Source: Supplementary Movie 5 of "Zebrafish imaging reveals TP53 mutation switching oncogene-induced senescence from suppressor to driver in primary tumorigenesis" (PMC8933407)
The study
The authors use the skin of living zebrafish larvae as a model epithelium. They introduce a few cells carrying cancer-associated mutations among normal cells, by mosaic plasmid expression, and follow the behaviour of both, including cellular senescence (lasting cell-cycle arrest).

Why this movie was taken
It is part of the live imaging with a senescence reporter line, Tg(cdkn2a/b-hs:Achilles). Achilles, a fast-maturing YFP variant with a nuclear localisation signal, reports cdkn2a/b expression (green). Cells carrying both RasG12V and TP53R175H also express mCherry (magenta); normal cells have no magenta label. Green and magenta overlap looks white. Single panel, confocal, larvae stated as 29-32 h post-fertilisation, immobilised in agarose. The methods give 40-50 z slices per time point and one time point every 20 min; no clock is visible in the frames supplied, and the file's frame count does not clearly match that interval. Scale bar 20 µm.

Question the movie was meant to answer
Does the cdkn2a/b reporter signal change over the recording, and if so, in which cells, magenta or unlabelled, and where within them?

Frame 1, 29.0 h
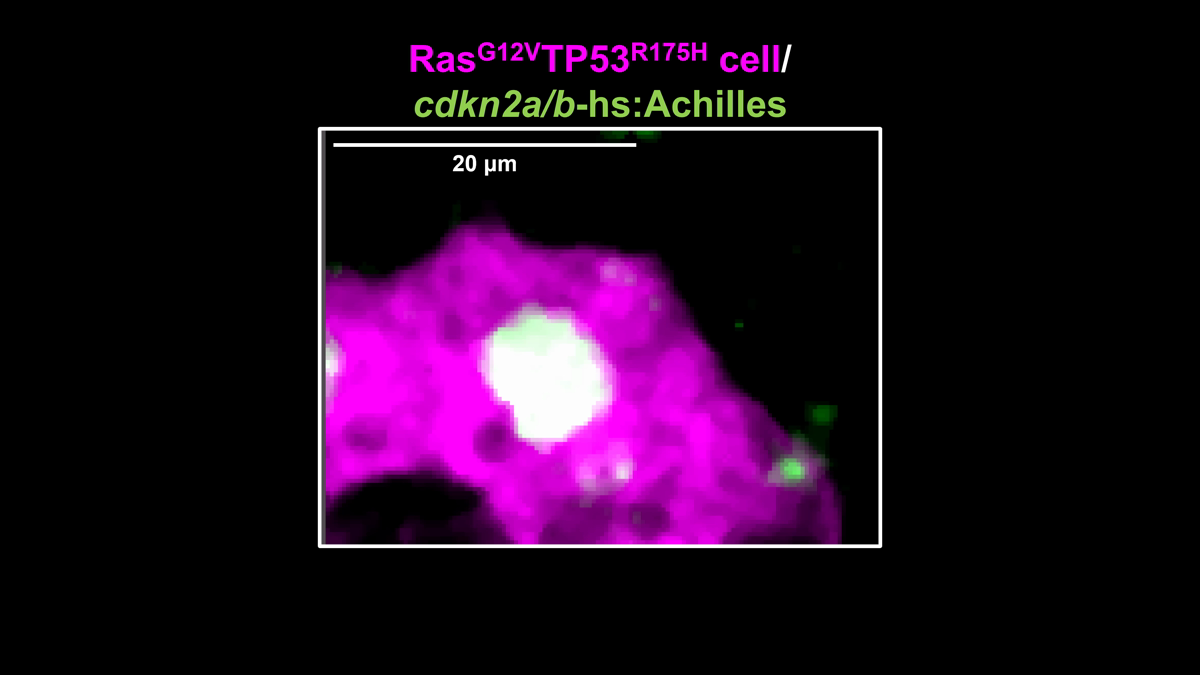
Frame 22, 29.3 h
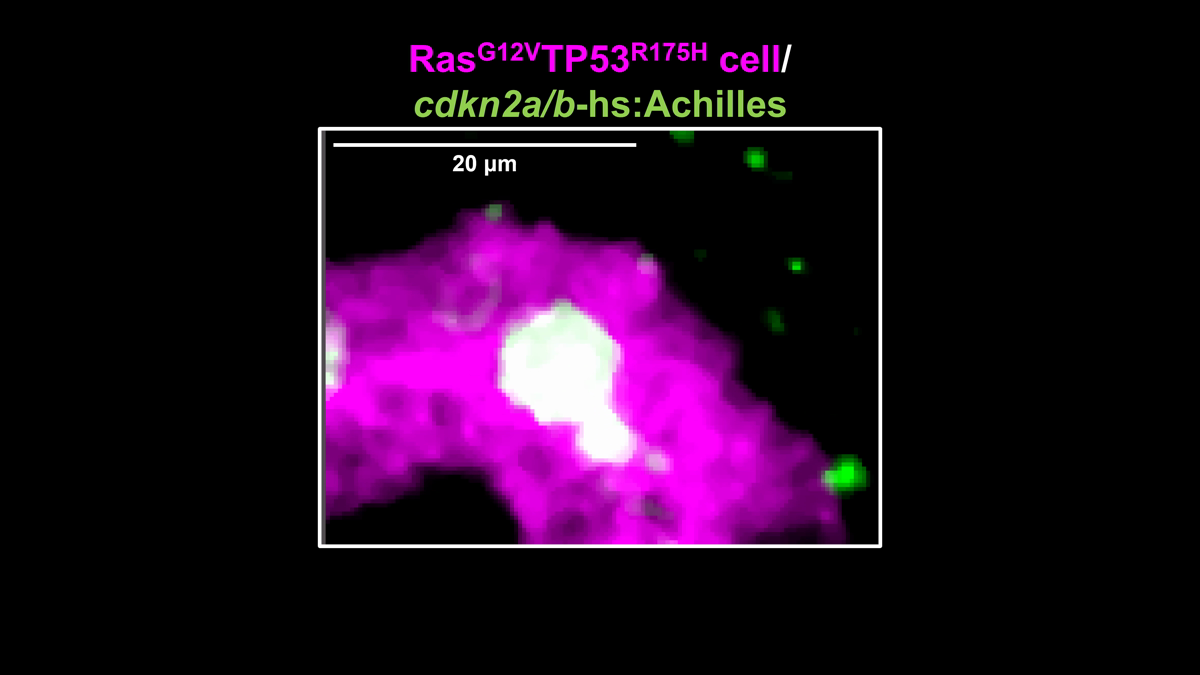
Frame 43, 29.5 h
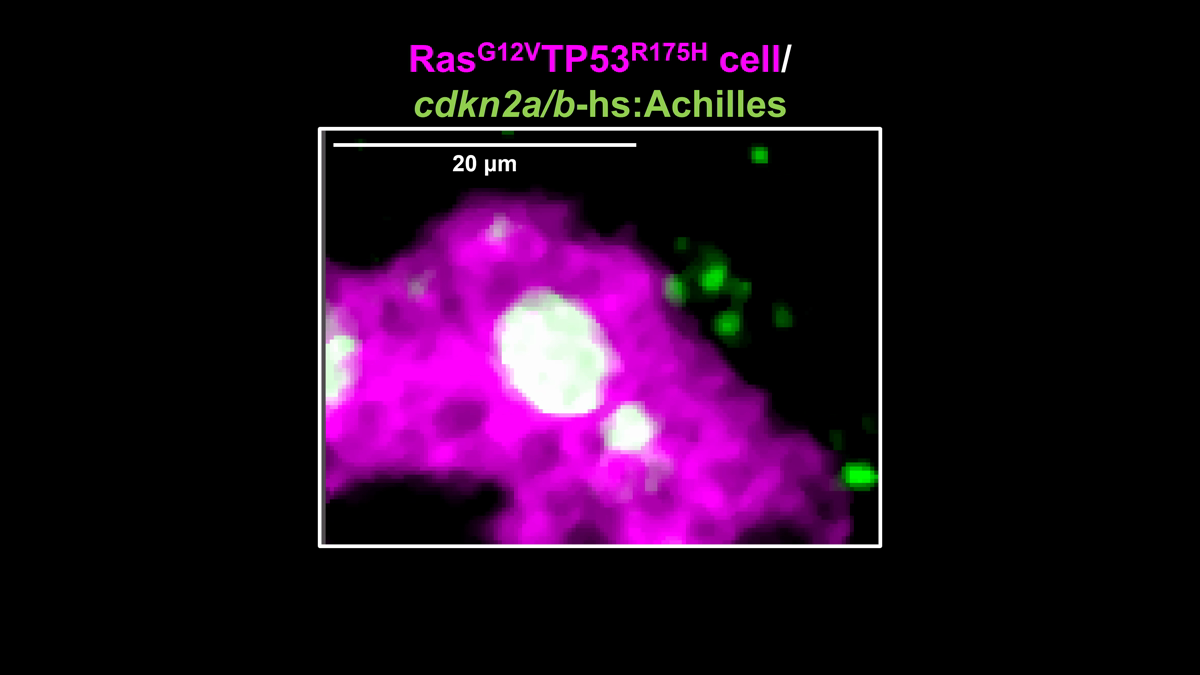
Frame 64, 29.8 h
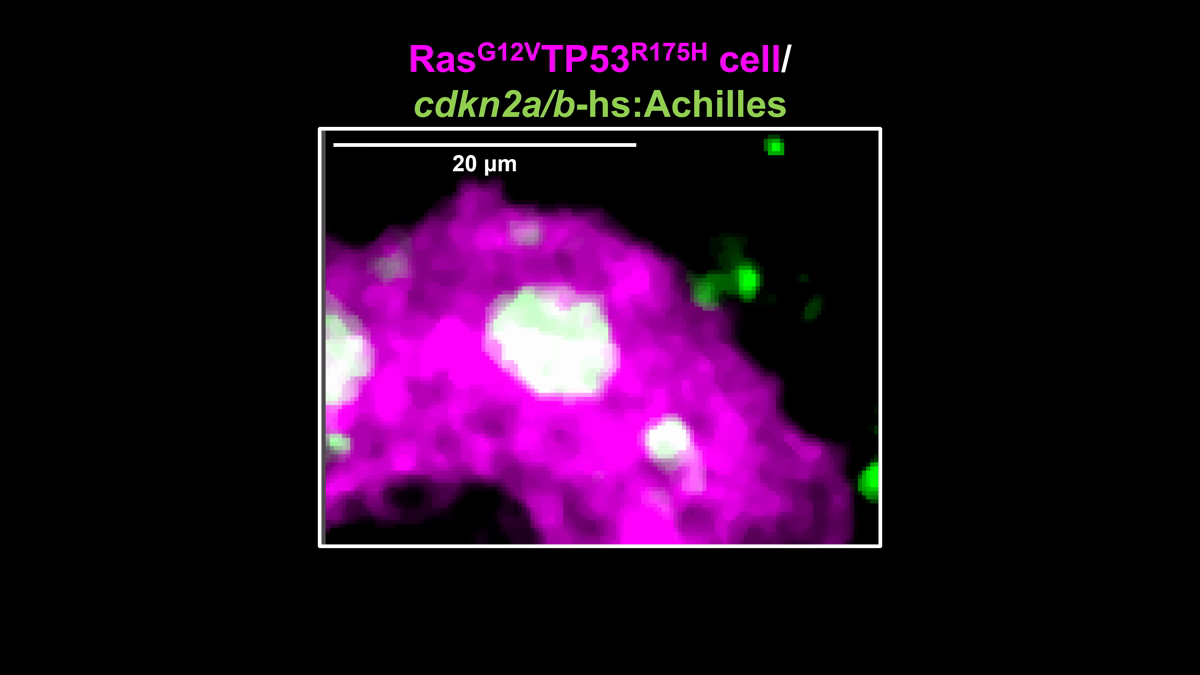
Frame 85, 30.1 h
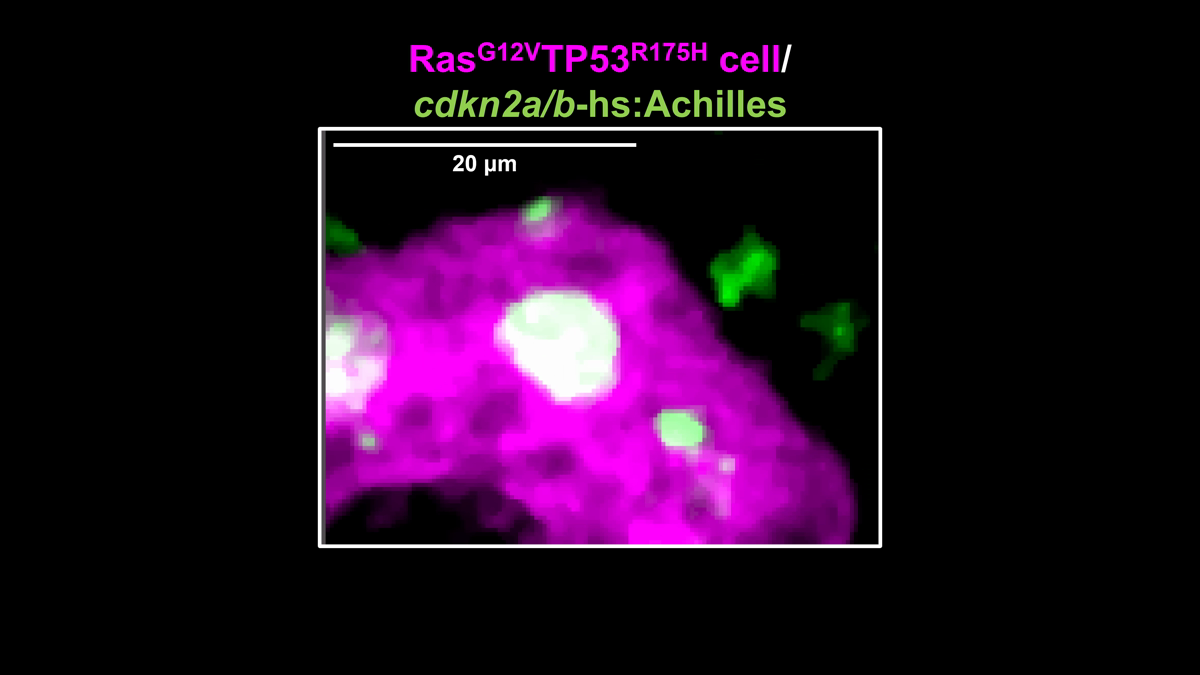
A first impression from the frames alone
The main nucleus gets smaller as the small body appears, as if a bud took part of it. Seen: no comparable body exists at 29.0 h; a lobe touches the nucleus at 29.3 h, a separate body lies beside it at 29.5 h, and about 4 µm away at 29.8 h. By rough eye estimate, nuclear projected area is largest at 29.0 h, falls by a fifth or so by 29.5 h and then stays lower, and nucleus plus body roughly add up to the starting area. Known: senescent and Ras-stressed nuclei can bud off cytoplasmic chromatin fragments, which can trigger cGAS-STING inflammatory signalling. Inference: this may be a nuclear bud detaching within about two true imaging intervals. It would be a possible link from the oncogenic nucleus to signals affecting neighbours. Saturation, rotation and depth overlap could produce the same areas.

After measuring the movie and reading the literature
Bright body beside nucleus, budding not shown
In the one cancer-mutant cell that could be followed, a small bright body separates from beside the nucleus as the nucleus looks about 13% smaller, but the nucleus shrinks as much later with no new body and similar bodies occur in a second cell before its nucleus lights up, so budding from the nucleus is not shown.

The tests that would decide the matter cannot be run: the files hold no z-stacks and no DNA, lamin or cGAS marker. What follows concerns one event in one cell.

The question was whether the nucleus of a RasG12V-TP53R175H skin cell shed a bud as a small reporter-bright body appeared beside it.

Seen: the file holds 11 distinct images. In the first there is no separate body. In the second a lobe joins the nucleus by a neck. In the third a body about 3 um across stands apart, and it later lies 10 um from the nuclear edge. Nuclear projected area falls 13-14% from the first to the third image, rather than a fifth. It does not then hold steady: with narrow parts removed, 2 of the 9 other steps lose as much (9% and 13%) with no new body. The shrinkage is therefore not specific to the supposed budding. The nucleus is saturated and later dims. That areas roughly add up is no test: the sum depends on threshold, and projected area need not be conserved (inference).

The best control is Movie 4, one other cell. Saturated green bodies are present before its nucleus has visible reporter, and bodies of 2.5-4.9 um lie at or within the mutant cell's outline. They cannot come from that nucleus. The authors label several non-specific fluorescence in Supplementary Fig. 10d. In Movie 5 the body ends dim, in a magenta-poor hole, as vacuole content would; a bud taken into a lysosome would look the same.

One measurement went against me. If a separate body had simply overlapped the nucleus in the first image, the later nucleus plus a body-sized disc should rebuild that outline. It does so only partly (IoU 0.90, 54 of 58 um2), with the disc on the opposite lower side to the later lobe. Rotation or real shrinkage must be added.

I favour a cytoplasmic body not derived from this nucleus (0.60) over a detaching bud (0.25). Chromatin fragments are given as up to 1-2 um, and detachment was 1 of 97 blebs in a living worm. Zebrafish embryonic surface epithelium can engulf dying-cell material, but engulfment is untested here. The inflammatory link is untested too.

Supplementary Fig. 10e shows this body without comment; Figs. 2, 4 and 5 do not address it. Nuclear budding itself is known. A z-stack with a DNA label at the first two time points would settle it.

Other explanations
1) Nuclear bud or bleb that detaches (0.25). For: lobe, neck, separation, lasting signal as an NLS reporter could give; the overlap model leaves 4 um2 of image 0 unexplained; senescent Ras cells bleb chromatin. Against: area loss is not specific to that step; comparable bodies occur beside an unlit nucleus; wider than the 1-2 um given for chromatin fragments; detachment 1 of 97 blebs over 8 h in C. elegans; NLS-GFP blebs in cultured cells mostly persist or reabsorb. No DNA or lamin marker.

2) Micronucleus from an earlier division, hidden by overlap (0.10). For: NLS reporter in a compact body. Against: no division seen, no DNA marker.

3) Pure display artefact creating a false body (0.05). For: saturation about 65%; nuclear axes and centre shift. Against: the body is followed in ten images, joined in one and separate in nine.

For the area fall alone, rotation, height change and dimming below saturation are likely contributors (inference).

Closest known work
Nearest: PMC3206950 (opened at passages): time-lapse of interphase nuclear budding into micronuclei in cultured cells with DNA and lamin marked. Same: lobe separating from a nucleus. Differs: markers prove it there.

PMC7846272 (opened at passages): review of cytoplasmic chromatin fragments blebbing from senescent nuclei, including Ras models, up to 1-2 um. Same: senescent Ras cell. Differs: DNA-marked, smaller.

PMC13761373 (opened at passages): NLS-GFP tracking of blebs, mostly persisting or reabsorbing. Same kind of reporter; no detachment in the passages read.

PMC10085788 (opened at passages): in vivo bleb detachment, 1 of 97 in 8 h, worm skin.

PMC13522565 (opened at passages): zebrafish embryonic surface epithelium engulfs apoptotic material. Makes engulfed debris plausible. Differs: gastrula stage.

Not opened: PMC11666244, PMC11882782. One search for budding in zebrafish Ras skin returned no such paper. What would be left as new, live budding in zebrafish skin, is not shown here.

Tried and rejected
Area conservation as a test of budding: rejected, the sum varies 103-112% with threshold. Hidden body in image 0: opening and radial profile show only a 1-2 um2 bulge, and the overlap fit was inconclusive and partly against me. That run stopped before its last part, so the second nucleus as a control for dimming was not measured. Magenta dip at the body against other cytoplasm: ambiguous in most images (28th-79th percentile), low (6th-13th) in images 4, 7, 8 and 10. In a check the object at (229,244) is the panel border and was ignored; nuclear parts are also listed in later images. A check returned nothing and was rerun.

